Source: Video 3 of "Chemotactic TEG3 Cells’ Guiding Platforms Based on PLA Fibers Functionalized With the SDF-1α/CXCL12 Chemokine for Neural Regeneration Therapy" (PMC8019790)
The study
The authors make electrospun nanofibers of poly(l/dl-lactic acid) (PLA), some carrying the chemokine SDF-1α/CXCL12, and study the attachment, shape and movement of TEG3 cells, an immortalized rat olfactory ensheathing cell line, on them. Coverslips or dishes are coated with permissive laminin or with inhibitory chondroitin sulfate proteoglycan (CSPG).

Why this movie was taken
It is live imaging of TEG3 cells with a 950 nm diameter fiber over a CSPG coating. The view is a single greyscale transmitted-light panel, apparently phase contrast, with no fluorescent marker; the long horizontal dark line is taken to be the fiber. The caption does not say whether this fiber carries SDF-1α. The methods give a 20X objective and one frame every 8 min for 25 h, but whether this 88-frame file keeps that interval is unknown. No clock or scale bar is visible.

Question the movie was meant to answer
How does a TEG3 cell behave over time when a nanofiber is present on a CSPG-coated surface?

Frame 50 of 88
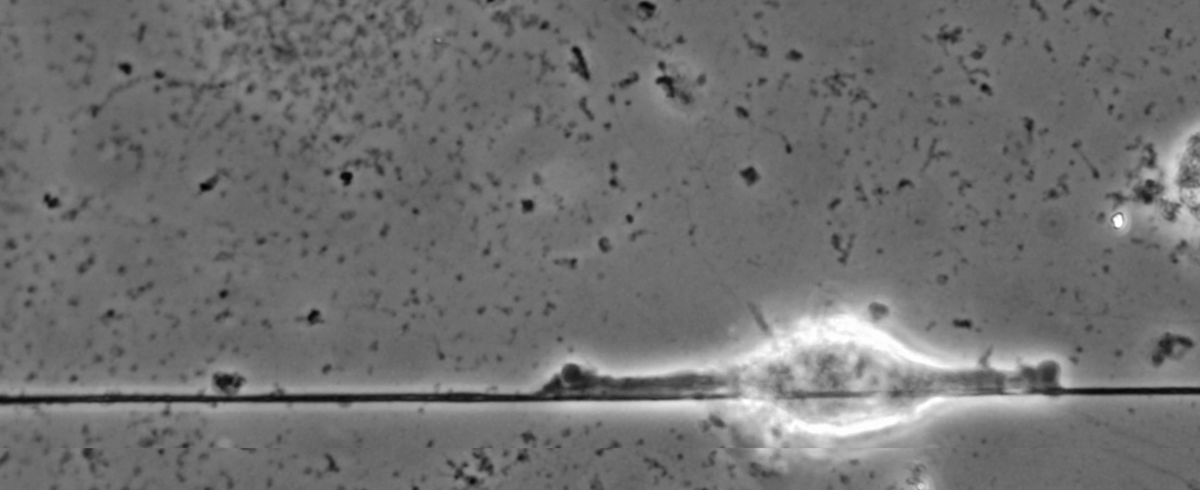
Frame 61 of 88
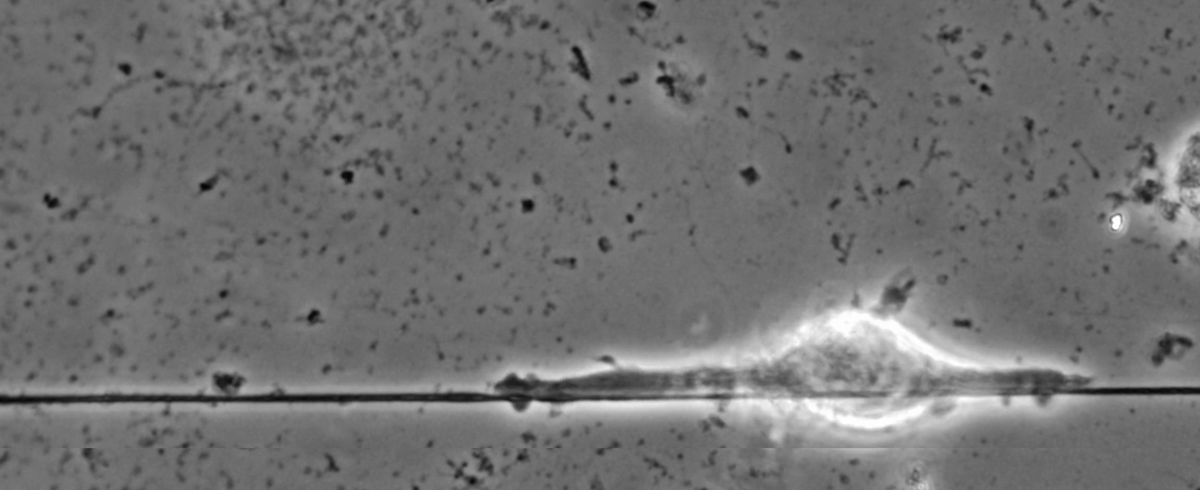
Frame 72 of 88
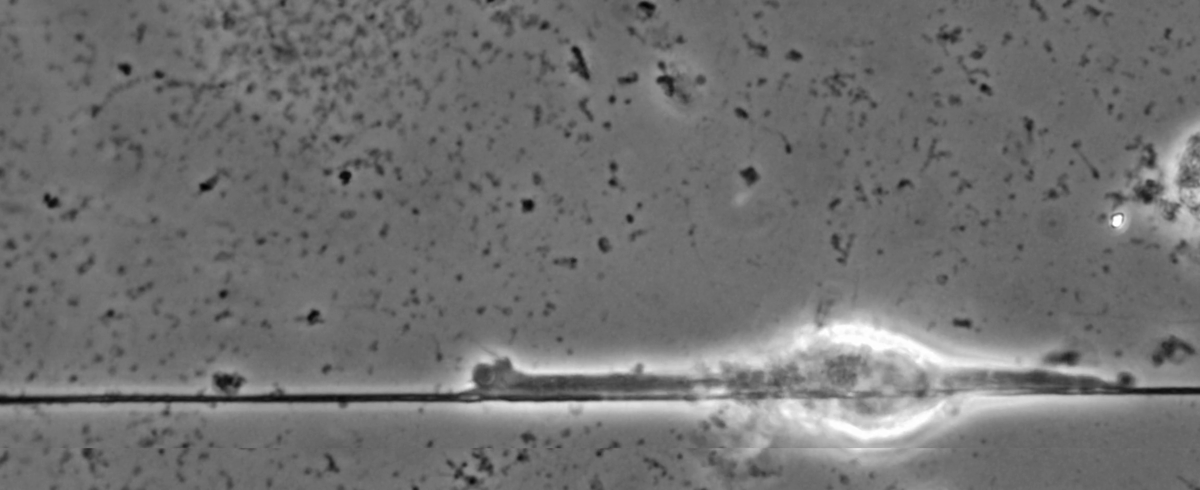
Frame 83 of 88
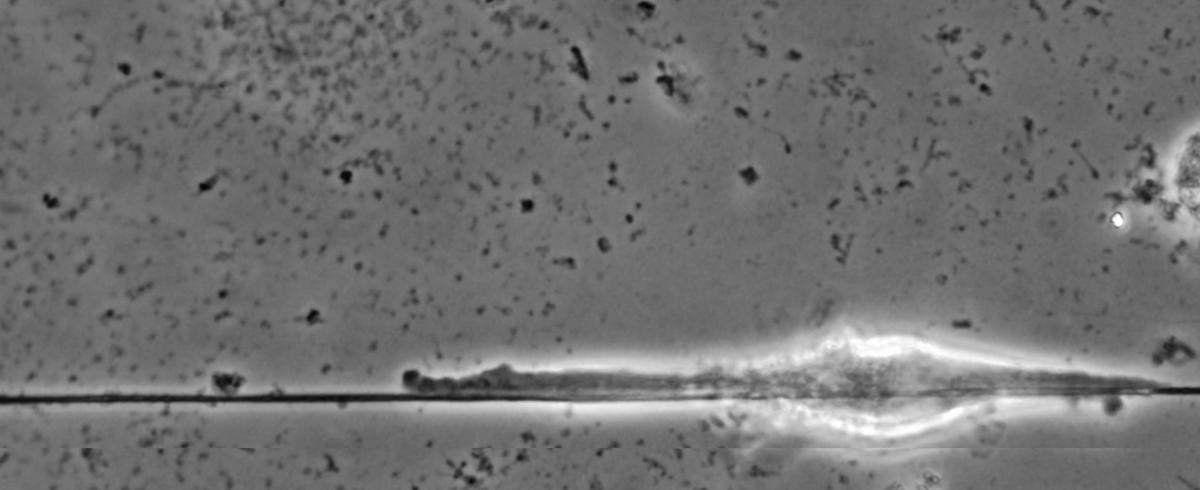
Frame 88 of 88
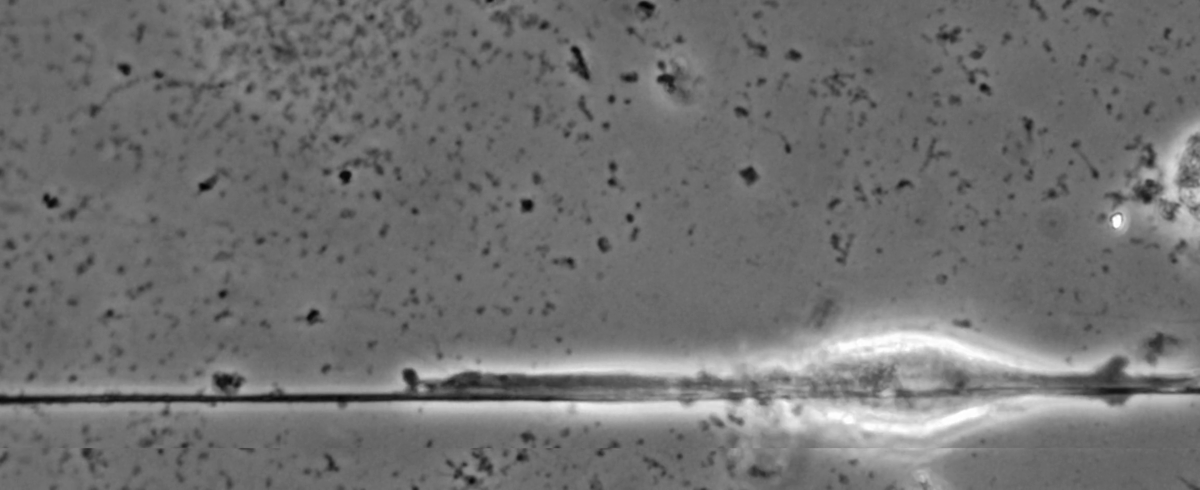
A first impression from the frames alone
The cell lengthens about a nearly fixed tip-to-tip midpoint while its body slides off-centre, like nucleokinesis rather than migration. In the contact sheets both tips move outward between about frames 43 and 88. By rough eye reading, the point midway between them hardly shifts along the fiber. Over the same frames the bulge moves clearly toward the shorter process, so the body ends well off-centre. The notes call this slow one-way drift of the cell. It may instead be the body moving inside a cell whose two ends spread about evenly. Somal translocation inside an extended process is known in neurons and migrating glia. Inference: tip outgrowth and body movement are controlled separately, and body position could foreshadow later polarity. Caution: the shorter tip reaches the edge of view at the end, so the last midpoints are lower bounds.

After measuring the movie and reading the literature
Cell body slides off-centre while both ends spread
In one glia-like cell on a thin fiber, both ends spread outward by similar amounts so the cell's middle point hardly moved, yet its bulky body slid toward one end, a separation of body and end movement already known in other stretched-out cells.

What could not be tested comes first. There is no nuclear dye, no perturbation and no later polarity switch, and the slide was seen in 1 of 3 cells examined: this one, but 0 of 2 read roughly by eye in Video 1, where the body stayed near the midpoint. Video 2 is a multicellular strand.

In this one cell the observation holds. Between the means of frames 43-47 and 84-88 the left tip moves 175 px left and the right tip 144 px right, so the midpoint shifts 15 px, opposite to the body. Internal texture of the body moves about 59 px right over frames 43-88 (24 overlapping tracks, sd 6.9; backward tracks 41-59 px), while static patches move 0.6 px or less. Even stretching would shift these points by -19 to +36 px and falls short at every seed. The stated refutation, a midpoint moving with the body, does not occur. Only the last frame or two risk clipping.

Some measures go against a clean block slide. The fine-texture centroid moves left by 24 px and the rear outline lags the front (18-34 against 67 px). The total halo centroid moves only about 19 px and the upper one about 7. These are confounded by granular material and halo on the left process, but they leave room for flattening with forward flow.

The window also hides history. The left tail lets go at about frames 21-24; the body then moves about 70 px right between frames 25 and 43 while a new left process grows. The later slide is a slower, uneven continuation (1.8, 0.4, 1.5 px per frame). The simplest reading is body movement toward the older process after rear release, while the freed rear spreads again.

So the motion resembles nucleokinesis, but nuclear movement, separate control of tips and body, and prediction of polarity are all unshown.

The source paper describes bipolar elongation and 'advance' on fibers; none of its four figures or its supplement gives body position against the tips. The kind of behaviour is known: in rat C6 glioma cells on adhesive lines, nuclear movement is uncoupled from the cell centroid; myosin II controls soma translocation in olfactory ensheathing cells; Schwann cell nuclei travel along processes. What is left as new is one measured cell of this line, on a fiber, with a lengthening rear. Tracking many isolated cells with a nuclear dye in a wider field would decide whether it is a rule.

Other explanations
1. Flattening of a rounded cell with the rear shoulder held back and mass flowing forward (about 15%). For: bulge height falls from about 69 to 56 px; the rear outline moves 18-34 px against 67 at the front; fuzzy material stays near x 700-800 below the fiber. Against: patches across the interior all move, mostly 50-70 px.
2. Ordinary bipolar migration rightward with a rear process extending instead of retracting (about 15%). For: body and right tip both advance. Against: the left tip advances the other way at least as fast, so the cell as a whole does not translate.
3. Uniform stretching of an already off-centre body: insufficient, predicts -19 to +36 px.
4. Drift, fiber slip or tracking artefact: under 3%; static controls 0.6 px or less.
5. Edge clipping hiding midpoint drift: at most the last frame or two; midpoint is 798 at frame 52 and 784 at frame 82 with the tip in view.
6. A chemokine difference along the fiber: cannot be tested; the caption does not state functionalisation.

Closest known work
Nearest: PMC3972233 (opened by passages; correction PMC4079688 opened). Rat C6 glioma cells made bipolar on 5 micron fibronectin lines; edges, cell centre and nucleus tracked; legend states no coupling between nucleus and cell centroid in C6, strong coupling in U87; in blebbistatin-treated U87 the nucleus oscillates while edges stay stationary. Same: body or nucleus moving independently of the cell centre in a one-dimensional bipolar glia-derived cell. Differs: glioma, flat line, oscillation, tracked nuclei. Left as new: one olfactory ensheathing line cell on a fiber, a one-way slide during net lengthening.
PMC5498622 (opened by passages): cultured olfactory ensheathing cells; soma translocation and its reversal or acceleration by myosin II gradients. Differs: leading/trailing mode, no midpoint measurement in the passages read.
PMC3522601 (opened by passages): Schwann cell nucleus travels along the process more than 100 microns; multipolar cells move tips while the soma moves slowly; bipolar cells retract the trailing process. Differs: here the rear process lengthens.
PMC7463699, PMC9443471: abstract openings only, leads not tests.

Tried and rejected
Halo-mass centroids: small or no rightward shift; contaminated by the process halo. First tip thresholds: picked up debris and brightness drift; replaced. Fine-texture centroid: moved left; confounded by granular material on the left. Uniform-stretch null: insufficient. Drift and edge clipping: insufficient. Video 1 whole-fiber kymographs: cells touch and round up, so only two cases were read from crops, by eye and without a body track.

